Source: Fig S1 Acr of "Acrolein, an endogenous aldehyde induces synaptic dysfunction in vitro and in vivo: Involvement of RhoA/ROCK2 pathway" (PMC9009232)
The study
The authors expose cultured primary rat neurons, and mice and rats, to acrolein, a reactive aldehyde found at raised levels in the brain in Alzheimer's disease, and examine neuron structure, synapses, memory and the RhoA/ROCK2 signalling pathway.

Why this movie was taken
It is the acrolein-treated member of a pair; the other file, "Fig S1 CT", is presumably the untreated control. It shows a single field of living primary neurons, described in the text as cortical (the culture methods describe rat E18 hippocampal neurons). The text linked to Fig S1 gives 5 µM acrolein, chosen to match the level reported in early Alzheimer's brain. The image is transmitted light in grey, with no fluorescent marker, so no colour reports a molecule. There is one panel and 11 frames. Scale bar 100 µm. No clock is printed and the frame interval is not stated; other acrolein treatments of cultures in the paper last 24 h, but it is unsure whether the movie covers that period.

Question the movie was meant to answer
Does the structure of the neurons and their processes change over time in the presence of acrolein, and if so, how?

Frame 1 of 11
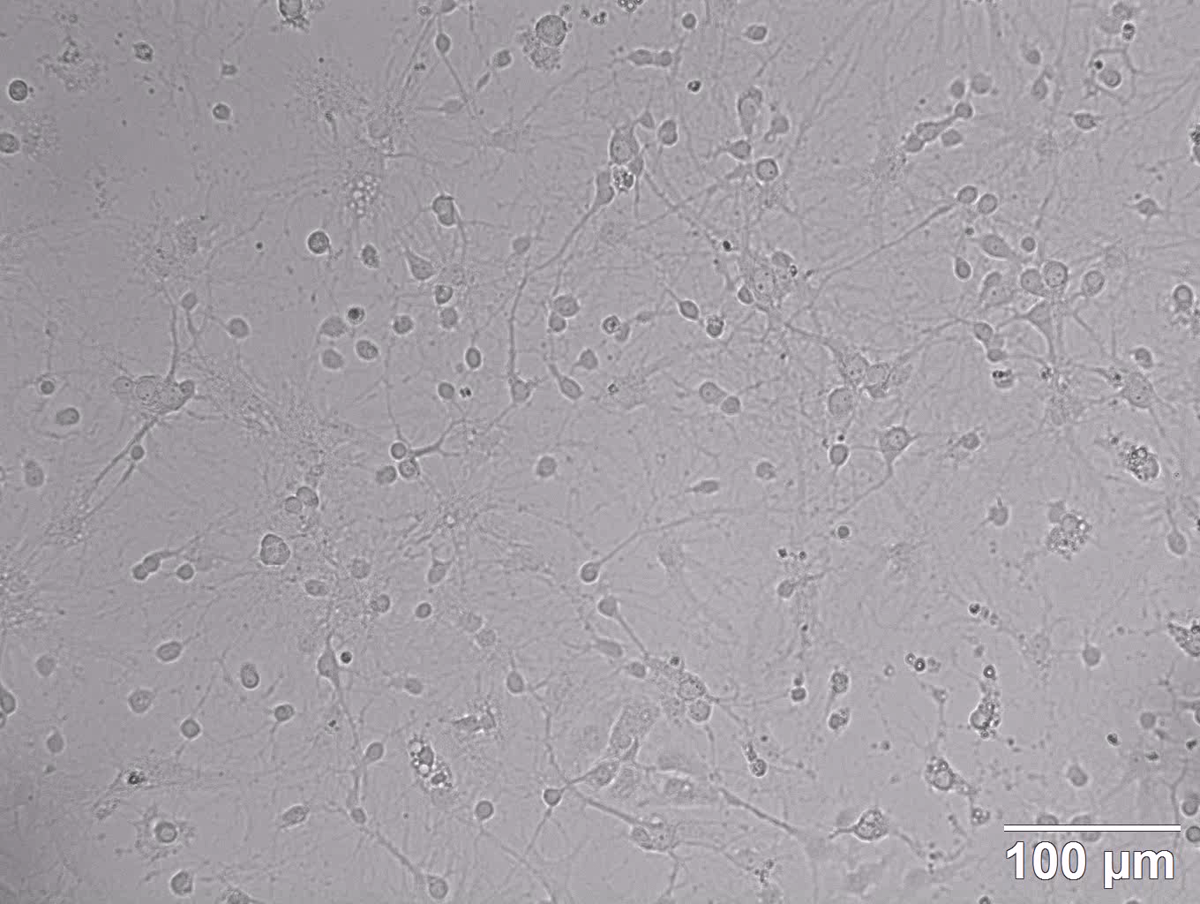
These are dissociated embryonic rat neurons that have rebuilt a network on the dish. Many smooth, round to pear-shaped cell bodies, roughly 10–15 µm across, send out tapering processes, and a mesh of fine neurites fills much of the space between them. Microtubules form the core of each neurite and carry motor-driven supply from the soma, while actin shapes its growing tips and branches and adhesion holds it to the substrate. A neurite lasts only while outgrowth and adhesion balance contractile tension.

Acrolein can upset that balance. It reacts with cysteine, lysine and histidine side chains and depletes glutathione. The study asks about RhoA/ROCK2, which in other neurons raises actomyosin contraction and stabilises actin through LIM kinase and cofilin, favouring neurite retraction.

At this first time point the network is largely intact: long processes run continuously between cells, and most somata have smooth outlines. The culture is not pristine, though. Small, dense round bodies are probably dead cells, and a few vacuole-filled cells are degenerating or perhaps phagocytic. Broad, flat cells beneath some neurons are probably glia. Whether acrolein has already acted is unknown, so this existing damage is the baseline, and later beading, breakage or loss of neurites is the change to watch for.

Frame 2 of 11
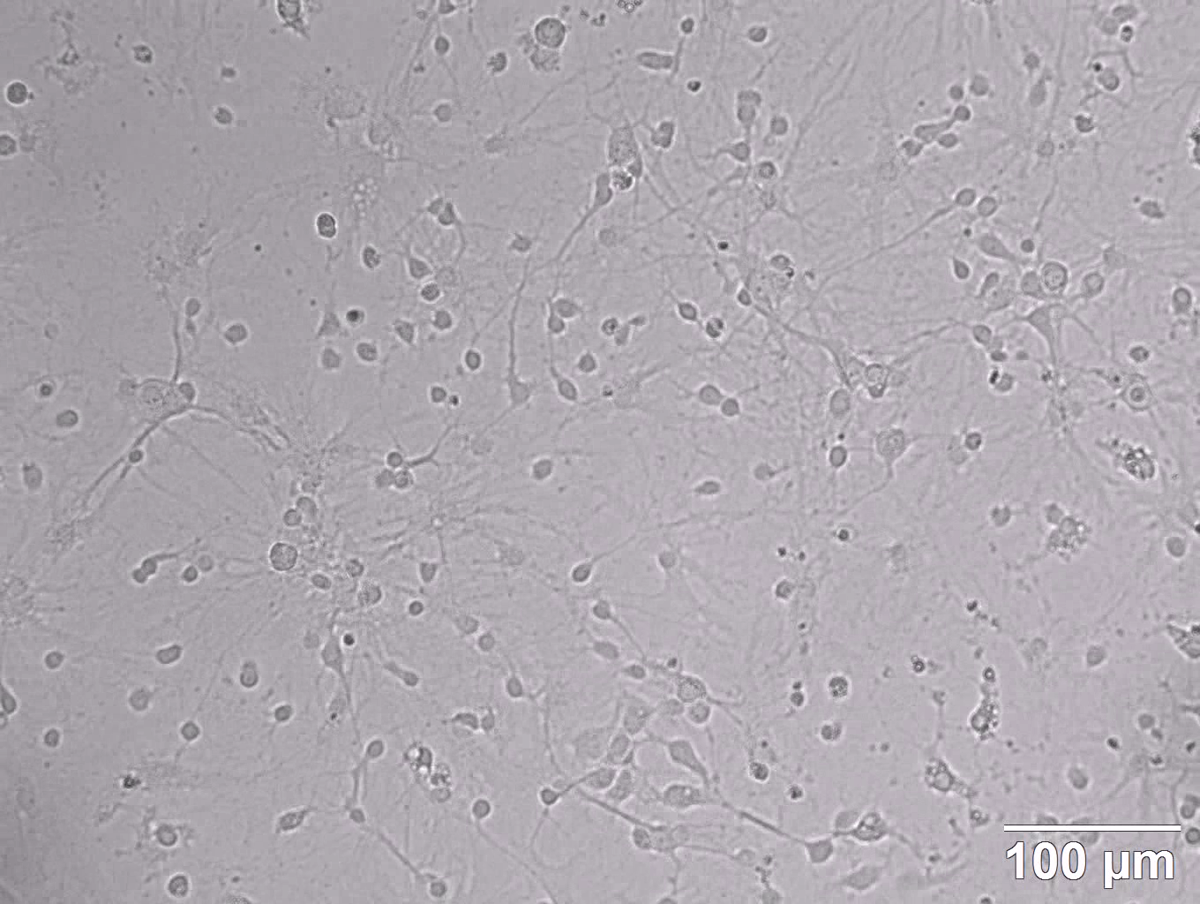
The thin, spread cells move first, while the neurons' main trunks hold. In the lower centre, the flat cells I called probable glia change from faint sheets into compact bodies with sharper edges, as if drawing in against their adhesions. Toward the lower right, a broad flat cell at the end of a thick process likewise gathers into a small angular body. A multipolar neuron right of centre loses its side processes and rounds up, keeping a short taper at its base. Shape change on this scale fits actomyosin pulling against weakening adhesion, although ordinary culture motility could contribute.

Beside the neuron cluster at the left, the diffuse mesh resolves into two roughly parallel strands. These could be neurites zippering together or the margins of a thin cell, and the slight focus change here prevents a choice. The same shift could hide a fine process that rose from a nearby group of somata. That group's thick branch persists, and thin, straight strands radiate below the cluster.

Many somata have shifted slightly, yet most stay smooth, and I see no wave of swelling or lysis. That favours early structural remodelling over mass death. RhoA/ROCK2 activity is not visible here.

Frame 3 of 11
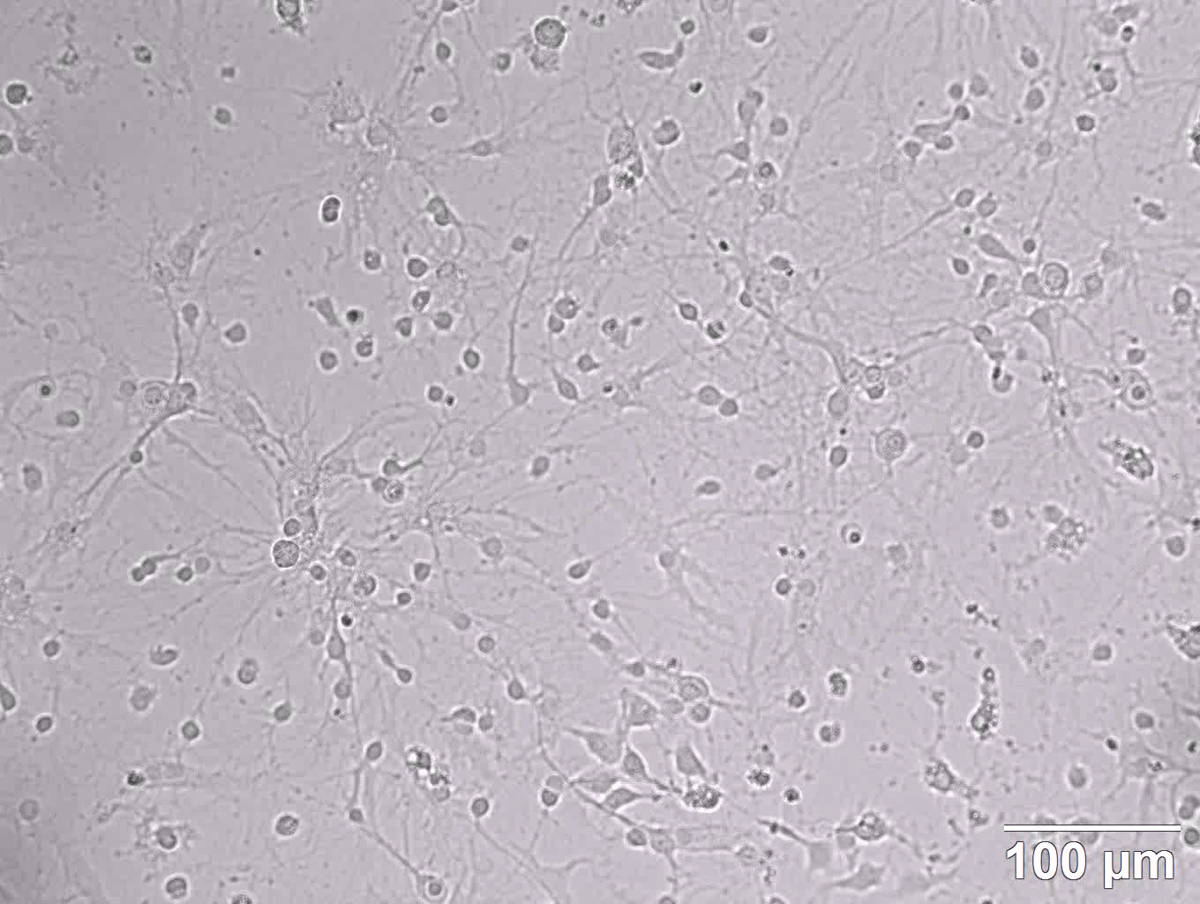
Damage now reaches individual cell bodies, while most of the network holds. In the lower-centre cluster, a refractile, granular body sits where there was a smooth oval soma, and the thick process that ran from there is broken into short remnants. The soma has probably degenerated and its process failed with it, though a debris-laden cell moving in could look similar.

Its neighbours, the probable glia, have pulled apart into angular, sharp-cornered cells with tapered tips. That shape suggests contraction against a few remaining adhesions, consistent with actomyosin tension, although their identity and RhoA/ROCK2 activity remain untested. The multipolar neuron right of centre continues to round, its basal taper narrowing to a short stalk, another sign of process withdrawal.

Beside the left cluster, the paired strands now enclose an oval nucleus, so they are probably the margins of a thin cell instead of a neurite bundle. Many fine neurites still radiate outward from the cluster, and its trunks persist. The damage is patchy, not wholesale neurite loss.

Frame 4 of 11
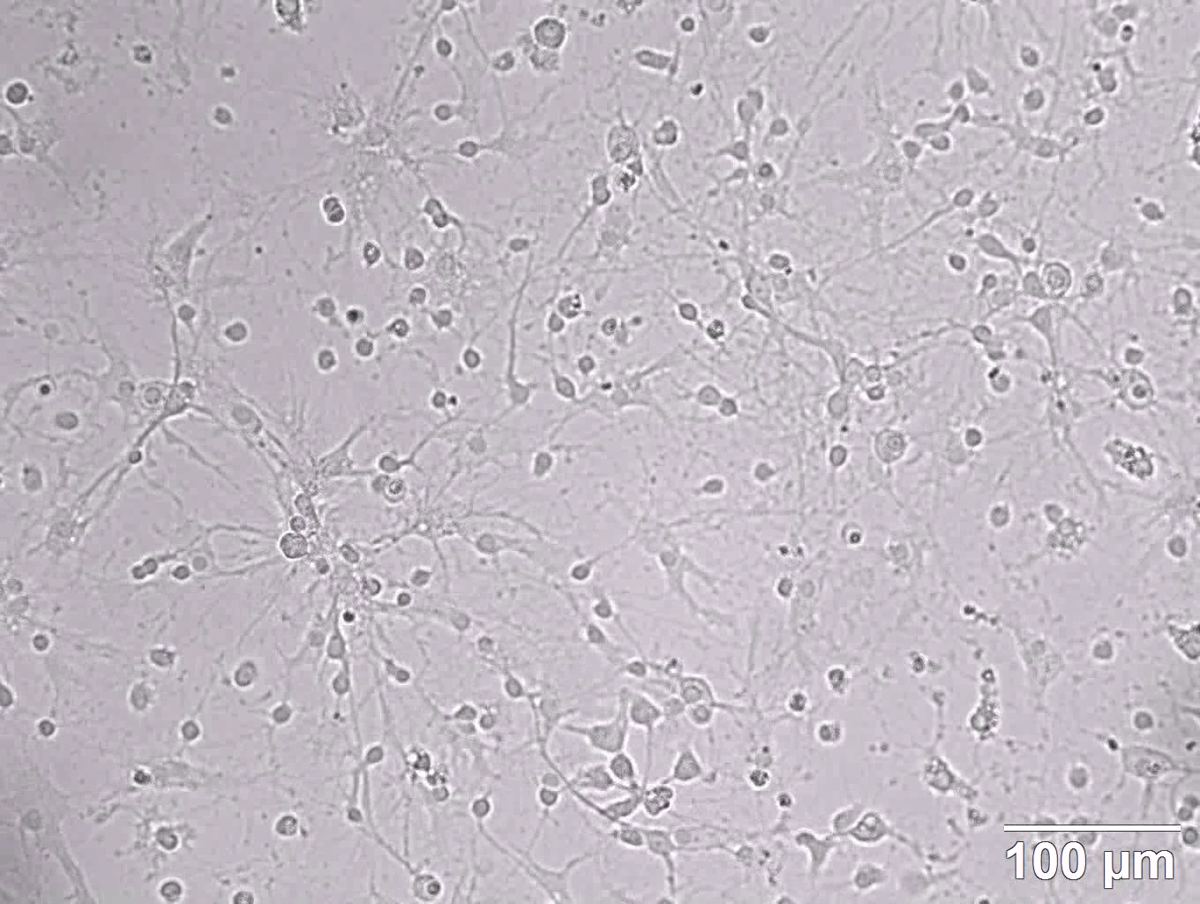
The network holds through this interval, and the clearest changes are in non-neuronal or loosely attached cells. In the lower-centre cluster, the granular, refractile body has moved roughly 25 µm in among the angular cells, so my earlier reading of a soma that degenerated in place is weakened; it is more likely a debris-laden motile cell or a corpse being pulled along by its neighbours.

The angular cells stay compact with pointed corners, consistent with sustained tension but without further collapse. Toward the lower right, a poorly defined flat cell is now a sharp-edged, tapered body, while another flat cell nearby shows a clearer outline and a process toward beaded debris. These are probably glia changing shape or exploring, though focus may add some of the contrast.

Around the left cluster, somata have shifted slightly closer together, perhaps pulled by their neurites, but radial neurites and main trunks persist. The vacuolated dead or phagocytic cells on the right hardly change, so I see no accelerating wave of neuronal death.

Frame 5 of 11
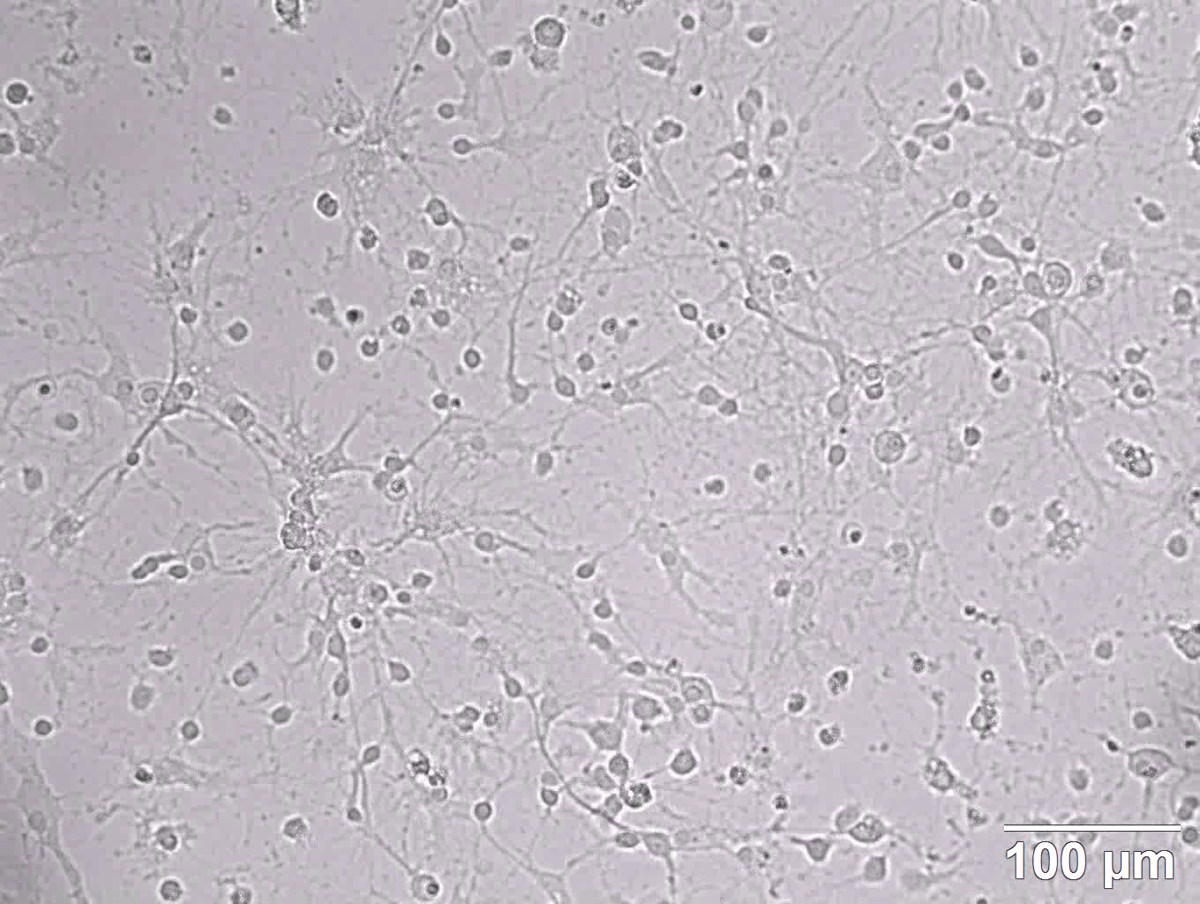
Some of the angular cells in the lower-centre cluster now lose their processes and round up, a step beyond the holding state I described last time. The triangular cell at the cluster's right edge becomes nearly round, with only a thin strand toward the granular body. The cell above loses its stout downward process, while their two-pronged neighbour stays anchored. This is what cells do when cortical actomyosin tension exceeds their remaining adhesion; RhoA/ROCK2 could drive it, but rounding before death or for division would look similar. The thick neurite bundle beside them persists, so the collapse is selective.

The granular body moves about 15 µm further in the same direction, deeper into the group. A steady drift toward the contracting cells favours a motile cell or a corpse being drawn in over a fixed one.

In the left cluster, the rounded somata press more tightly together but keep their outlines, and many radial neurites remain. Elsewhere, thin cells that were barely visible gain sharp borders: one in the upper centre becomes a distinct, compact body, and a flat cell at the lower right takes a domed outline. Their edges are probably thickening as they draw in, so contraction is not confined to this cluster.

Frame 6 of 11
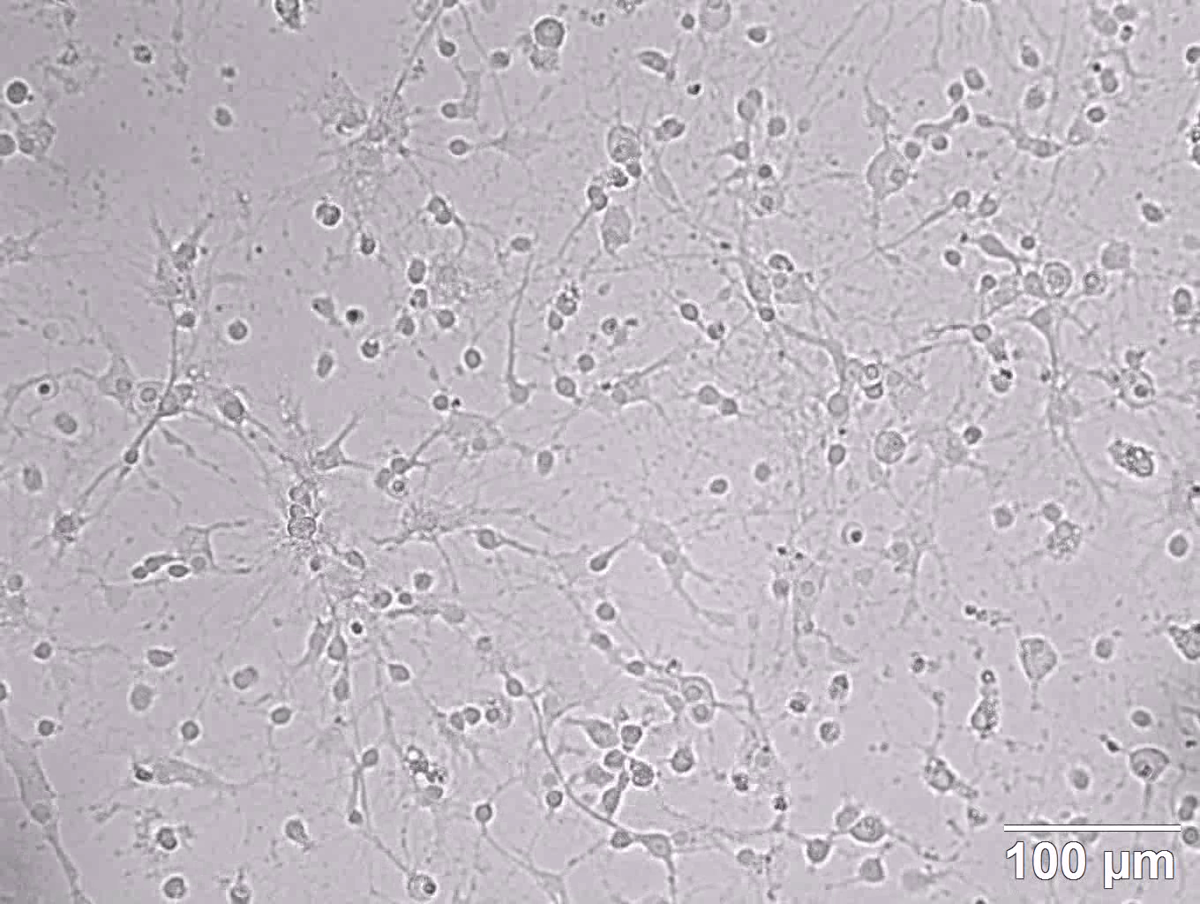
The flat cells, probably glia, now diverge: some contract while others stay spread, and the neuronal trunks survive. Toward the lower right, a broad, faint cell becomes a compact, smooth pear shape with one thin tail. A flat cell at the upper right similarly gathers around its nucleus, retaining slender processes. This fits contraction outpacing adhesion, though migration could give similar shapes and RhoA/ROCK2 remains unmeasured.

The lower-centre cells draw into a tight rosette, and the granular body shifts about 13 µm toward its middle. One large round cell appears to move about 20 µm inward, while another lengthens and sends a stalk to the junction, so rounding there is not a one-way collapse. Cells converging from several sides suggest that they pull on one another.

A neuron near the field's centre shifts toward a flat cell and now has a stout, tapered process to it, suggesting traction or migration. The somata of the left cluster remain crowded but outlined, with no clear loss among them.

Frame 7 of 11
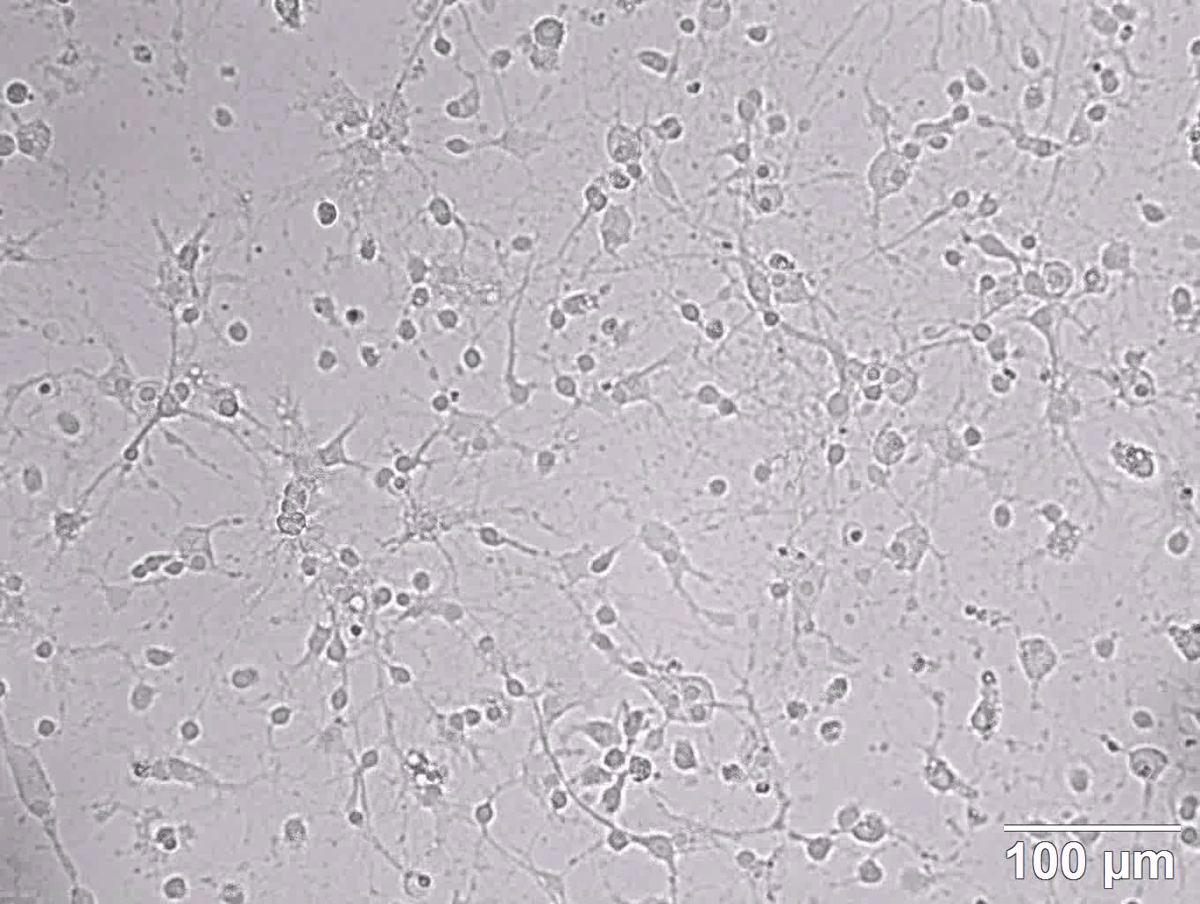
Shape change runs in both directions this interval, and the main neurite trunks still hold. In the lower-centre rosette, the rounded cell beside the pear-shaped one lengthens and regains a pointed upper process, while the large round cell to the right becomes more angular. Such recovery argues that the rounding was mostly reversible actomyosin contraction or motility, not death. In Neuro2A cells, comparable Rho/ROCK-driven rounding is blocked by inhibiting myosin II (PMC4179426).

Contraction continues elsewhere. A flat stellate cell right of centre, probably glial, draws into a compact body with a sharper edge, keeping its main processes. Above it, a smooth round cell turns coarse and granular, perhaps from vacuoles or early degeneration, though focus could contribute.

Around the left cluster, the radial fringe of fine neurites looks sparser and bright, refractile vesicles appear below the somata; local neurite loss is possible, but focus may hide some fibres. To the right of the rosette, a curved process now stands out as a continuous line. It could be a bundle of neurites under tension or the thickening edge of a thin cell whose nucleus lies inside the curve. RhoA/ROCK2 could drive this tension, but the movie cannot show it.

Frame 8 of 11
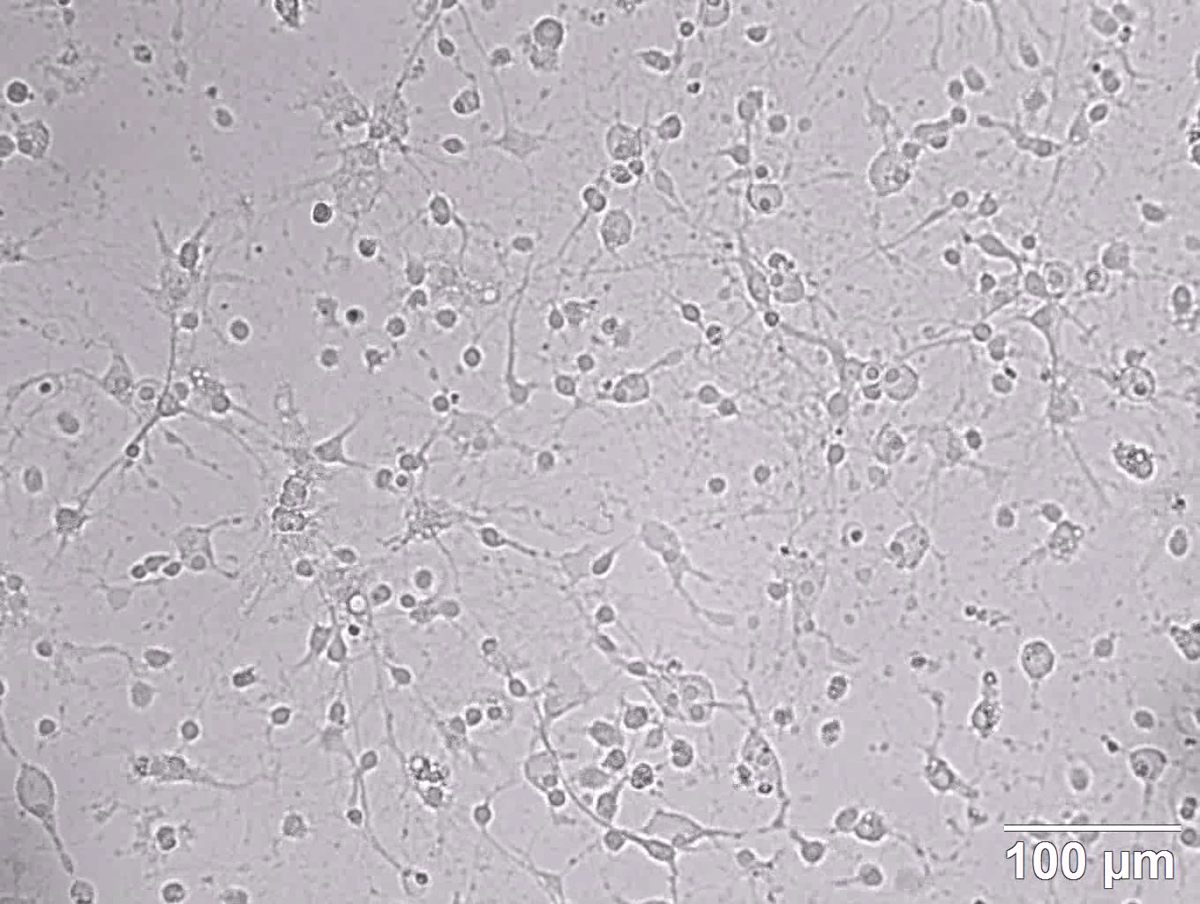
Thin cells now round up and bulge across the field, and one cell looks as if it is dying. Beside the rosette, three broad cells whose nuclei were already faintly visible there become sharply outlined, clear-bodied domes against the curved processes. Their nuclei stay in place, so these cells are probably thickening or swelling where they sit, not migrating in. The long spindle cell at the lower-left edge gathers into an oval body held by thin processes, and the pear-shaped cell at the lower right becomes nearly round, still on a thin tail. These are probably glia. Contraction beyond adhesion would produce rounding, whereas failing volume control would add swelling; the movie cannot separate them, and RhoA/ROCK2 is not visible.

Below the left cluster, an isolated, smooth oval cell shrinks into a small, dark, ragged body, which fits apoptotic condensation, though no marker confirms it. Nearby, one refractile vesicle enlarges into a smooth, round vacuole or bleb.

In the lower-centre rosette, the cells that had regained points lose them and round up, so their recovery was brief and they seem to swing between adhesion and cortical tension. The main neurite trunks stay continuous, so damage remains cell by cell.

